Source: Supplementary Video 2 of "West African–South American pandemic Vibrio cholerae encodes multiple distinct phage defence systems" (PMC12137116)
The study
The authors ask whether genes particular to one pandemic lineage of V. cholerae affect infection by bacteriophages. One candidate is grwAB, a two-gene operon from a genomic island, which they also express in E. coli and test against a collection of E. coli phages.

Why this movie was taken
To follow individual infected cells alongside growth curves of infected liquid cultures. Both panels show E. coli MG1655ΔaraCBAD infected with phage Bas24 at about 10 phages per cell; there is no uninfected panel. Left, "No system": cells without grwAB. Right, "+ GrwAB": cells producing GrwA and GrwB from an arabinose-inducible promoter. Exponentially growing cells were mixed with phage, left 2 min at room temperature, then placed on LB agarose with CaCl2, MgSO4 and 0.2% arabinose at 37 °C. The images appear to be phase contrast (cells dark), with no fluorescent marker. One frame per min, 0 to 180 min (clock printed). Scale bar 20 µm.

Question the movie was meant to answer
What happens to individual cells over three hours after adding Bas24, and does it differ between cells with and without GrwAB?

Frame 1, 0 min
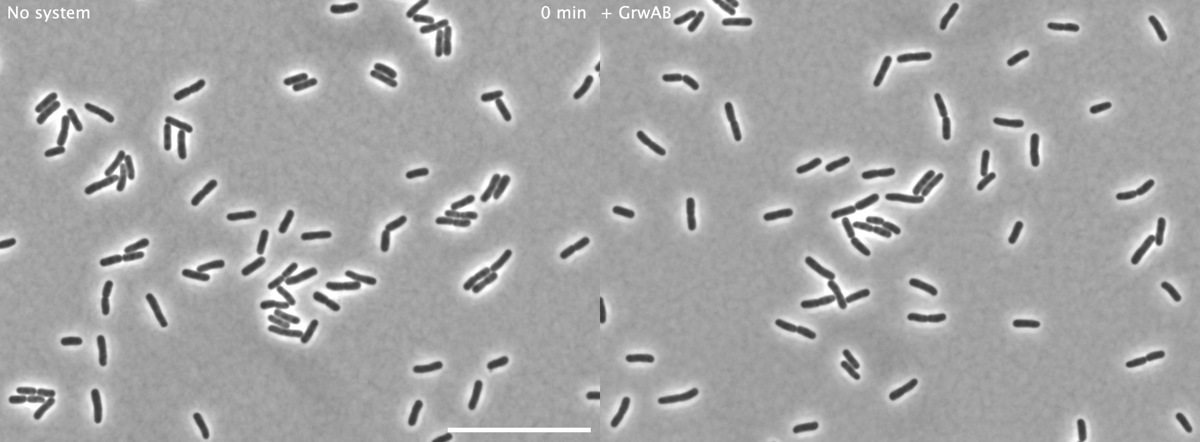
Each dark rod is an E. coli cell whose dense cytoplasm is held in by a turgid envelope. Such cells normally elongate, segregate their chromosomes and divide at midcell. Bas24 is a tailed phage that binds the cell surface and injects its DNA. A productive infection then copies that DNA, assembles virions and ends with phage enzymes breaking the envelope, so a lysed cell should abruptly lose its phase-dark contents. At about 10 phages per cell, nearly every cell should receive at least one genome if adsorption is efficient, but the phages are too small to see here.

The experiment asks whether GrwA and GrwB change that outcome. A defence that clears phage DNA early could let infected cells keep growing, whereas one that kills or arrests the host would spare only its neighbours. Bas24's relatives carry modified guanines in their DNA, so the proteins might act on the phage genome, but phase contrast cannot test this.

For now, both populations look like healthy, growing cells: intact, evenly dark rods, singly or in small groups, many constricted at midcell or still paired end to end as new sisters. Neither strain shows obvious lysis, so any infection has yet to alter cell shape or integrity.

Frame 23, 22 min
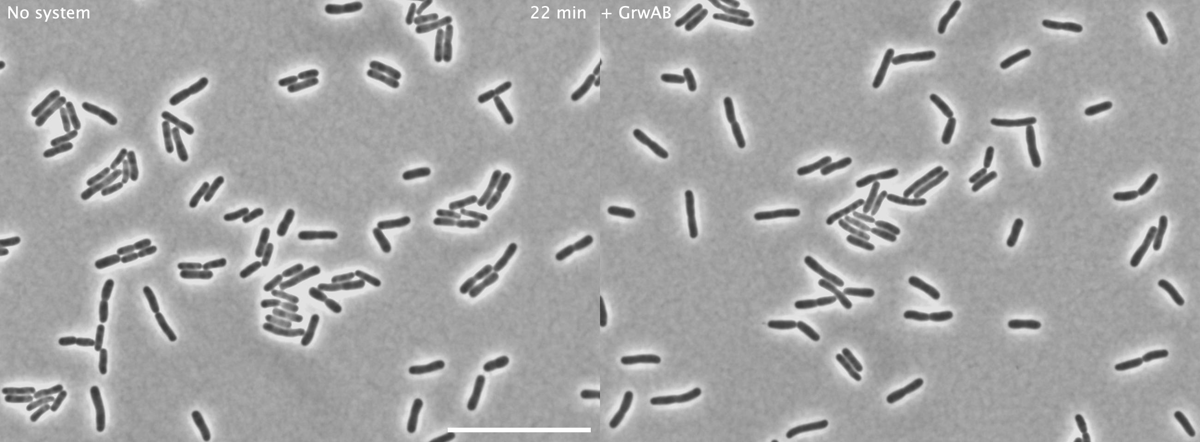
Both strains keep their envelopes intact and go on growing, but unevenly and mostly by less than a doubling. Several rods lengthen markedly, and some already constricted cells complete division, such as single rods without GrwAB that become sister pairs and a +GrwAB cell beside a neighbour that splits in two. Other isolated cells in both populations barely elongate. Fast-growing E. coli in LB at 37 °C would roughly double in this time, so many cells are probably held back. Phage takeover of host synthesis could do this, but so could adjustment to the agarose after room temperature, and there is no uninfected panel to separate them.

No cell clearly lyses. The paler rods inside clusters keep their outlines and lie against close neighbours, whose phase halos brighten them. Any productive infection is therefore still in its latent period, when phage DNA replication and virion assembly would be invisible here. GrwAB has made no clear difference yet: defence at this stage need not change cell shape.

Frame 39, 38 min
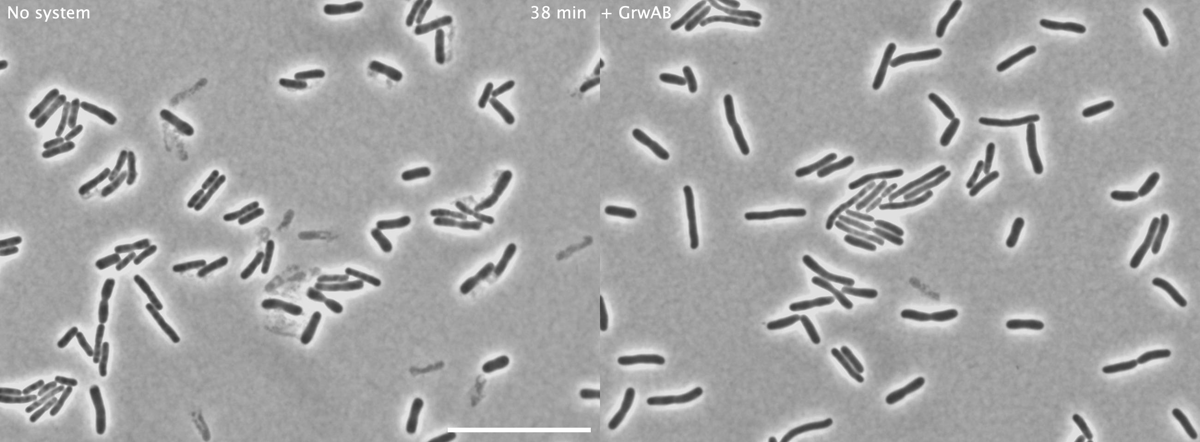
The phage's lytic cycle is now finishing in cells without GrwAB. From about 33 min, and quickly after 35 min, many of these cells lyse, both isolated rods and members of clusters. Most stay dark and rod-shaped until they lose their dense contents within a minute or two, leaving a pale rod-shaped ghost or scattered debris; one leaves a round ghost, as if its wall had softened before it emptied. In other tailed phages such sudden collapse follows holins opening the inner membrane and endolysin cutting the peptidoglycan; Bas24 probably does something similar. Lysis is staggered, with intact cells beside ghosts.

Growth before lysis helps explain who dies first. Isolated victims had lengthened by only about a fifth to a half in the first 30 min, while several single rods that are still intact doubled in mass and divided. The first were probably already under phage control, whereas the second may have escaped early infection.

Among GrwAB cells, only one isolated rod clearly lyses, the first visible difference between strains. The others remain intact, but while some add about a third in length since 22 min, many isolated rods add less than a fifth. GrwAB could therefore be blocking phage production, delaying lysis or leaving infected hosts arrested; survival of the envelope alone does not show recovery.

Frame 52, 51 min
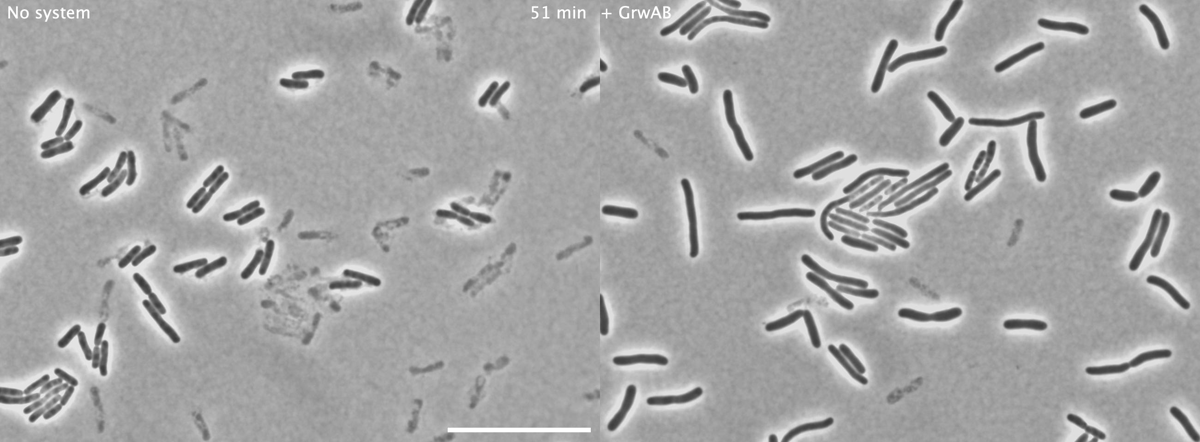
Without GrwAB, infected cells keep reaching the end of the lytic cycle, and roughly half of those still intact at 38 min have now become ghosts. Neighbours do not always burst together: in one touching pair, one cell lyses by about 39 min and the other between 44 and 47, while in a group of three the cells burst at about 33, 41 and 44. One cluster cell swells at one pole at 40 min before it empties, which fits an enzyme weakening the wall. Each infected cell therefore seems to run its own clock.

Most cells still intact lengthen by less than a tenth in these 13 min, although a few families add nearly a fifth. Several of these families had doubled and divided in the first half hour, so they probably escaped the first phages. Their slowing now, as neighbours burst around them, would fit new infection by released phage, but it is too soon for a second round of bursts.

GrwAB does not protect every cell: about four more lyse, three isolated rods and one in a small group. Most stay intact and keep growing in two ways. Isolated rods reach about 11 µm without dividing, while beside the cluster two short cells have become five by ordinary divisions. Others remain nearly static, which could mean arrest, delayed infection or slow recovery.

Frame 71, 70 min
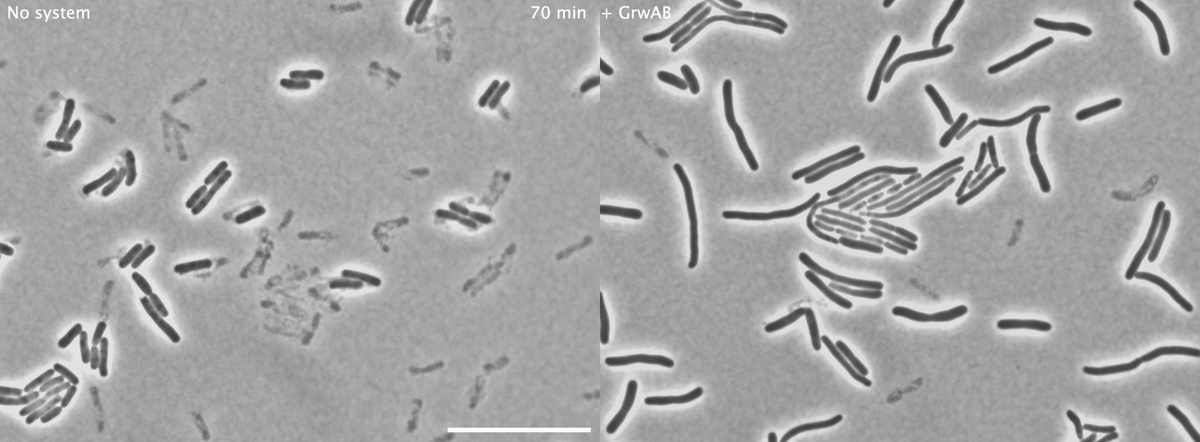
GrwAB now separates growth as well as survival. Many isolated GrwAB cells elongate without completing division: one rod lengthens by about a third, to roughly 14 µm, and others become similarly long, while the central cluster keeps expanding. Biosynthesis therefore continues but division lags in these cells. It does not lag in all of them: the short-celled family beside the cluster has been dividing about every 30 min, close to one of its own relatives that only elongates. Making GrwAB therefore does not by itself stop division, which makes an effect of infection more likely, such as DNA damage triggering the SOS response or a phage division inhibitor, although GrwAB levels could differ between cells. Protection remains incomplete: one touching pair collapses together between 57 and 60 min, and some short rods barely grow.

Without GrwAB, lysis slows to a trickle rather than stopping: one clustered cell rounds into a pale ghost by 54 min, another goes by 57 and a third at about 61. It picks up after 64, taking several more cells beside earlier ghosts. That timing, about one latent period after the first bursts, would fit reinfection by released phage, although slow primary infections remain possible. Surviving families still lengthen, but only by about a tenth to a fifth in 19 min, so intact envelopes do not indicate freedom from phage.

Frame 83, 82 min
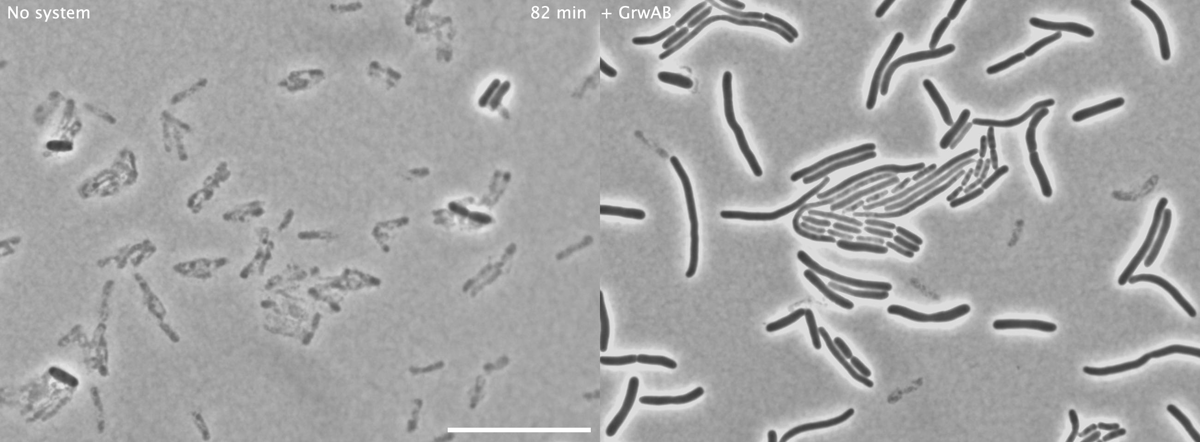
The cells without GrwAB now collapse in a second large burst of lysis: only about five stay dark and intact, against several dozen at 70 min. The bursts still run cell by cell. In one touching pair the longer cell empties by 72 min and its constricted neighbour by 76, while the large cluster breaks down over roughly 75 to 82 min until one cell is left. Clustering around 70 to 82 min, about twice the first latent period, strengthens the case for reinfection by released phage. So does the history of the victims: several, including that pair and a four-cell family, had grown and divided freely at first. Not all had a ghost touching them, so phage may have travelled, or some infections may simply have been slow.

GrwAB cells largely escape this wave. Only one clear loss occurs, a short rod touching a sister that survives. Others keep elongating, and some now divide: several parallel rods in the cluster split at about 70 to 77 min, the short-celled family beside it has grown to about ten cells, and a few long isolated rods show constrictions or gaps. Division is therefore resuming in some cells and never stopped in others. Whether these cells carry phage DNA remains unknown.

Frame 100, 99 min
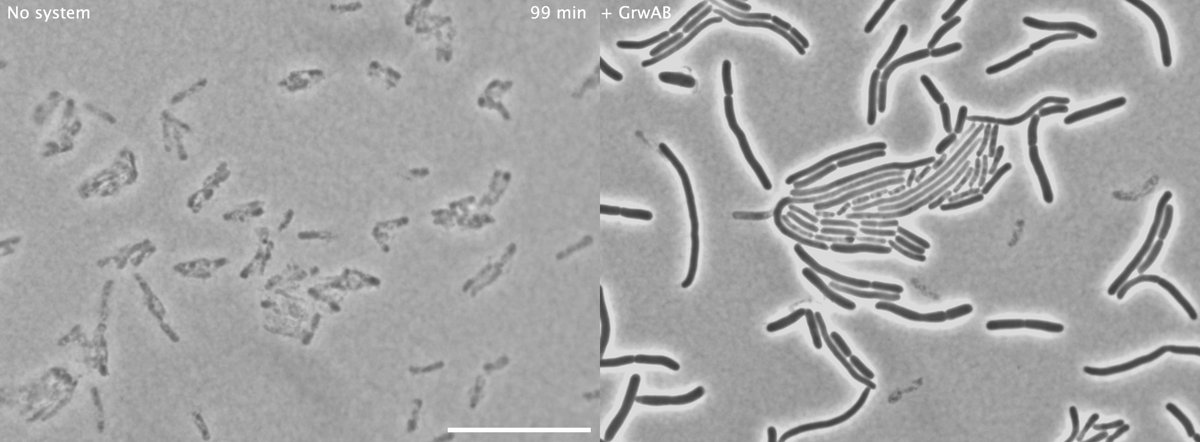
The phage has now finished off the population without GrwAB: every cell in this field is a ghost. Of the roughly five intact at 82 min, only one remains by 85, and that last short rod collapses between 93 and 96 min. No resistant or recovering cell emerges, though roughly a hundred cells is too small a sample to rule out rare ones.

GrwAB cells keep growing and increasingly divide. New septa or gaps appear in several isolated rods, including one split near its middle and, from about 87 min, another that cuts off a short piece near one end. Off-centre septa are expected when a long cell holding several possible division sites starts to divide again, so the earlier division block is probably easing in these cells. It remains incomplete: the long curved rod, now more than 20 µm, stays undivided, and some short rods barely grow.

Inside the cluster, rows of short, banded cells mark a family that has kept dividing, squeezed between long undivided relatives. The bands may be nucleoids, which look paler than cytoplasm in phase contrast.

Protection is not absolute: one long rod at the cluster's edge empties between 88 and 90 min, while its touching neighbours stay intact. Delayed infection or reinfection could explain this, so having elongated does not guarantee clearance of phage.

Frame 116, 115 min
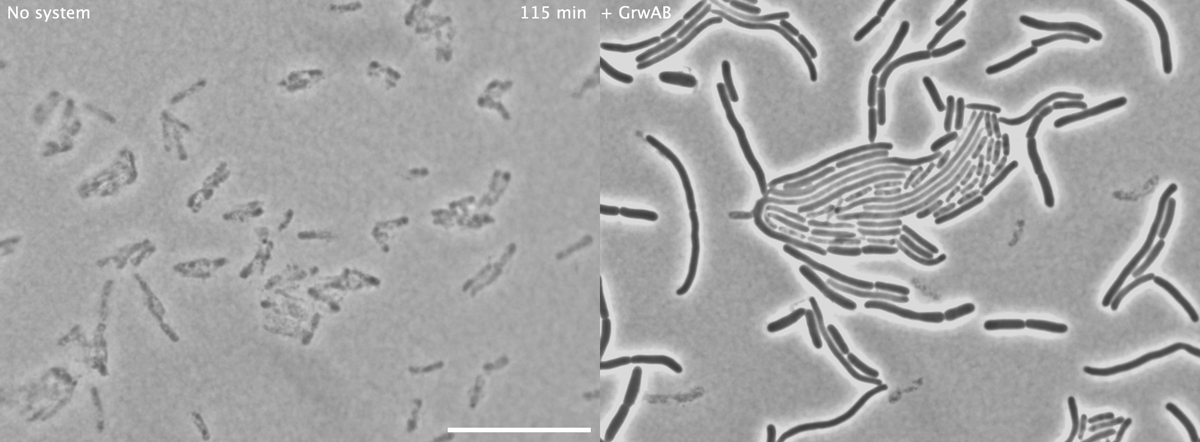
GrwAB cells continue to grow and restore division, but more slowly. The long curved rod lengthens by about 15% in 16 min, a doubling time near 80 min, against about 40 min when it was elongating earlier. Lingering infection, a cost of making GrwAB or shrinking nutrients could explain this. The central cluster still expands as one compact mass, its cells pressing together side by side.

Septation recovers unevenly. In the long rod leading to the cluster, the off-centre septum has fully separated the cells, and by about 111 min the shorter daughter slides alongside its sister, while another elongated pair gains new gaps. The curved rod still has no clear division. The rows of short banded segments in the cluster split further and multiply, so they are mainly dividing cells. Dark patches that appear among them, first as a spot at about 96 min that widens by 104, look like cells tipped up or lying over a neighbour, as crowding forces some out of the single layer.

Lysis continues at a low rate: one long rod touching a sister or neighbour empties between 112 and 115 min, while that cell stays intact. So productive infection can still finish despite GrwAB. Without GrwAB, only ghosts remain and nothing regrows.

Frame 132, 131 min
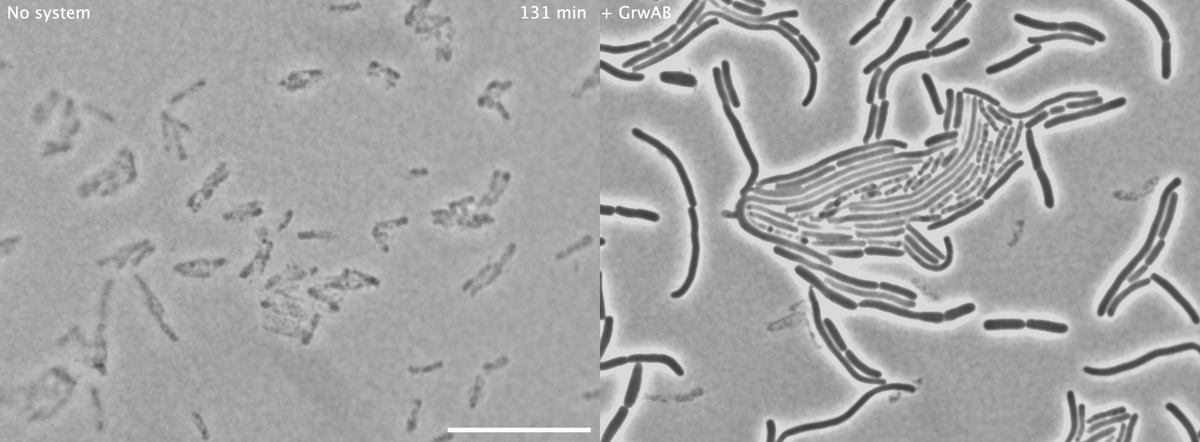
GrwAB cells keep growing while the phage continues to kill a minority. Below the central cluster, a short rod and what seems to be a touching neighbour empty together between 120 and 123 min, leaving pale ghosts, while a longer rod against them stays intact and dark. Such late losses would fit reinfection by phage from earlier bursts, or slow infections that GrwAB failed to stop.

The cluster still expands, and its interior becomes crowded rather than empty. Rows of short banded cells gain segments, and more dense spots appear at their ends and crossings. Colonies of E. coli under agarose are known to push cells out of a single layer as pressure builds (PMC4208374), so these spots are probably cells tilting or piling over one another. Some could instead be collapsed cells whose contents stay trapped by close packing.

Elsewhere, a rod at the cluster's edge lengthens and its free end curls into a hook, probably because its neighbours restrain the rest. The long curved rod finally shows a gap near its middle by 131 min. Another survivor extends over a lysed cell's debris. Without GrwAB, still nothing regrows.

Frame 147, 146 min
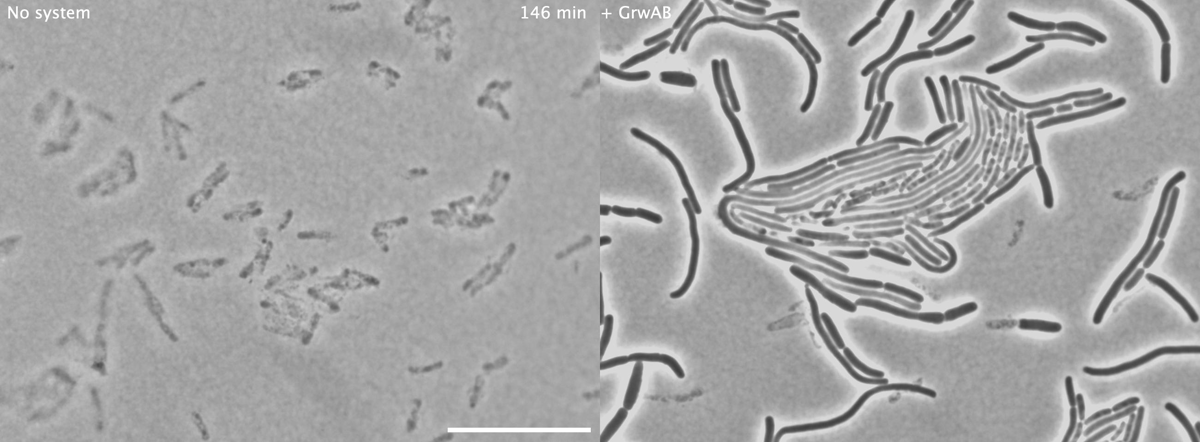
GrwAB cells go on growing and dividing while phage lysis still removes single cells. In an isolated end-to-end pair, one sister empties between 134 and 136 min and the other stays dark to 146. Over the same two minutes a rod in a separate bundle, far from that pair, turns into a pale ghost beside intact cells. At about 143 min a curved rod in a third group bursts, leaving only a thin trace while the long rods it touched stay dark. Sisters with such different fates suggest that separate later infections, or unequal inheritance of phage components or GrwAB, decide survival cell by cell; this movie cannot tell which.

The long curved rod has now separated at its central gap, and its two daughters' ends slide past each other from about 134 min, so even this late cell has recovered septation. The hooked rod grows into a tight hairpin around its neighbours, and the cluster expands.

Inside the cluster, the short banded cells keep increasing and spread through the bend as clean, regular rows, so division there continues. Toward the middle they overlap more and their outlines are harder to follow; piling into a second layer is the likeliest reason, though scattered lysis among them cannot be excluded.

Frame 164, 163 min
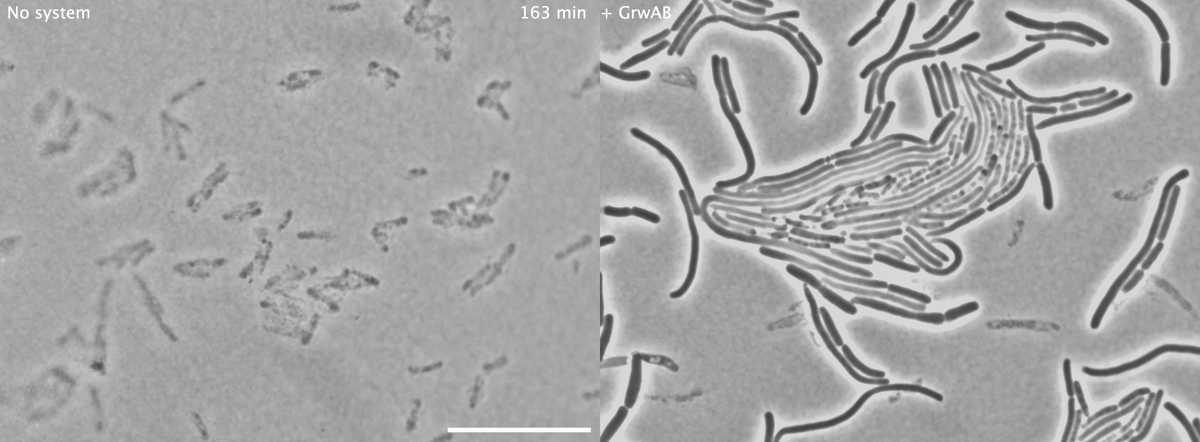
GrwAB cells still grow overall, but phage lysis now takes several more isolated cells, so protection remains incomplete late on. A short, broad rod empties between 146 and 149 min. Its sister had burst by 82, and it had stayed dark for about 65 min without lengthening, so it was probably held in a stalled infection rather than cured. The sister I described as surviving its partner then bursts between 149 and 152, a delay of about 15 minutes that would fit one infection running at unequal speeds as well as two separate ones. Over the same interval a rod near the lower edge of the field loses most of its contents, and the cell end to end with it pales gradually up to 163. Another, touching a long intact pair, becomes a ghost at about 161.

The central cluster pushes outward until its tip reaches a neighbouring rod, while many isolated rods barely lengthen, perhaps because of latent infection, GrwAB cost or local nutrient depletion.

Inside the cluster, a few dense round spots appear from about 152 min among the regular rows at the bend and enlarge. The rows around them stay intact, so the spots could be cells tilting upward under pressure or single cells rounding up as their walls fail. Without GrwAB, nothing regrows.

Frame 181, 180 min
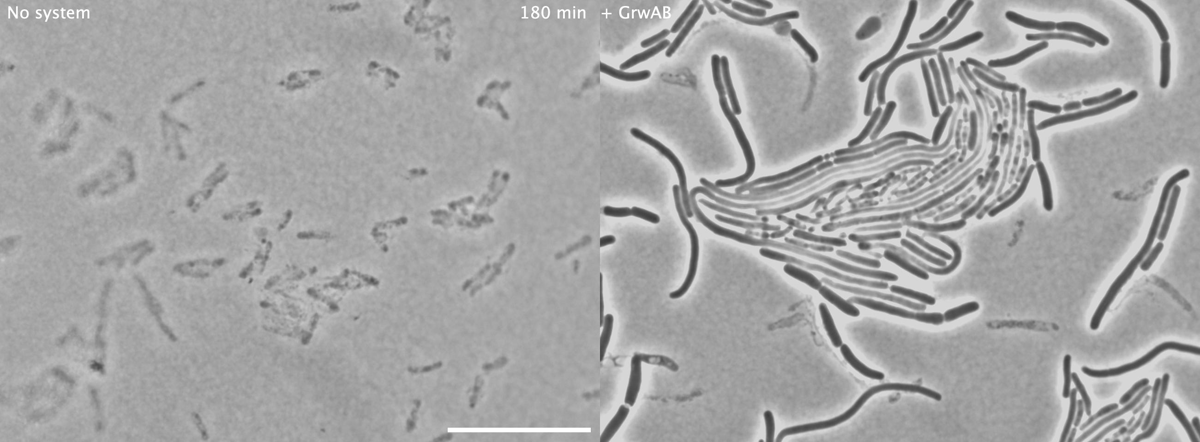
GrwAB cells still outnumber the dead, but the phage breaks open several more in these last 17 minutes, so resistance slows the epidemic here without ending it. A rod end to end with another bursts at about 169 min, one rod in the bundle beside the cluster's bend empties between 169 and 172, much of an arched rod fades to a ghost at 174, and a long thin rod below the cluster vanishes into faint debris between 174 and 177, while the pair it was touching stays dark.

Some cells fail differently. The rod left when its end-to-end neighbour burst at 169 shortens and swells into a plump oval from about 171 min, yet keeps most of its dense contents. Beside the arched rod, a short rod rounds into a sphere by about 165 and stays that way to the end. Losing rod shape while keeping contents suggests weakened peptidoglycan with the membrane still holding. Phage endolysin acting from within, or released by the burst neighbour, could do this, but the movie cannot tell which.

The cluster's interior stays crowded with overlapping short cells and dense spots, and several isolated rods barely lengthen. Without GrwAB, nothing regrows by 180 min. The movie shows prolonged survival and growth for many GrwAB cells, but not whether survivors have cleared the phage.

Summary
Phage Bas24 takes over an E. coli cell, multiplies unseen, then breaks its envelope, so a dark rod becomes a pale ghost within minutes. Without GrwAB, lysis begins about 33 min after the movie starts and has emptied roughly half the cells by 51 min. A trickle follows, then the rest burst mainly between 70 and 82 min, and the last goes at 93 to 96 min. Nothing regrows by 180 min. The delay between waves fits reinfection by released phage, though slow primary infections could contribute.

With GrwAB, only about five cells lyse by 51 min. Most others stay intact. Many isolated rods elongate with few completed divisions until septation increasingly resumes, from about 70 to 82 min, while a family beside the cluster divides about every 30 min over the first 80 min. The central cluster keeps expanding, but growth slows: one long rod's doubling time rises from about 40 to about 80 min by 115 min. Lysis continues one or two cells at a time to 180 min, so protection is strong but incomplete. GrwAB may act before or during phage production; phase contrast cannot show where, or whether survivors have cleared phage.

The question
The movie answers clearly that fates differ. Cells without GrwAB all lyse: ghosts are common at 51 min, every cell is a ghost at 99 min, and none recovers at 131 or 180 min. Most GrwAB cells remain dark at 99 min, and many have grown or divided by 131 and 180 min, beside scattered ghosts. This argues against GrwAB acting only by quickly killing its host. The movie only partly answers why. Without an uninfected panel or a phage marker, survivors could be cured, slowly infected or never infected, and slow growth could come from phage, GrwAB expression or nutrient loss.

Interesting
First, without GrwAB the early victims lengthened by only about a fifth to a half in 30 min, whereas several families that burst in the second wave had doubled and divided by then. Many survivors of the first wave therefore probably escaped first infection, so the effective dose was well below 10. I am moderately sure; labelled phage DNA or washing away free phage would test it.

Second, GrwAB cells often grow long with delayed, sometimes off-centre division, yet the family beside the cluster divides normally next to an elongating relative. Expression of GrwAB alone is therefore a weak explanation, unless its level varies between cells; infection causing SOS or a phage division inhibitor fits better. Uninfected induced cells, an SOS reporter and a sulA mutant would help separate these.

Third, some GrwAB cells die late or strangely. One short rod stays dark and barely changes length for about 65 min after its sister bursts, then lyses, which suggests a stalled infection. Two others lose rod shape but keep dense contents, from 165 and 171 min, which suggests partial wall damage. Dense spots inside the cluster, from about 96 min, more probably reflect cells piling into a second layer, but I am unsure. Membrane dye, focal stacks and propidium iodide would distinguish these.

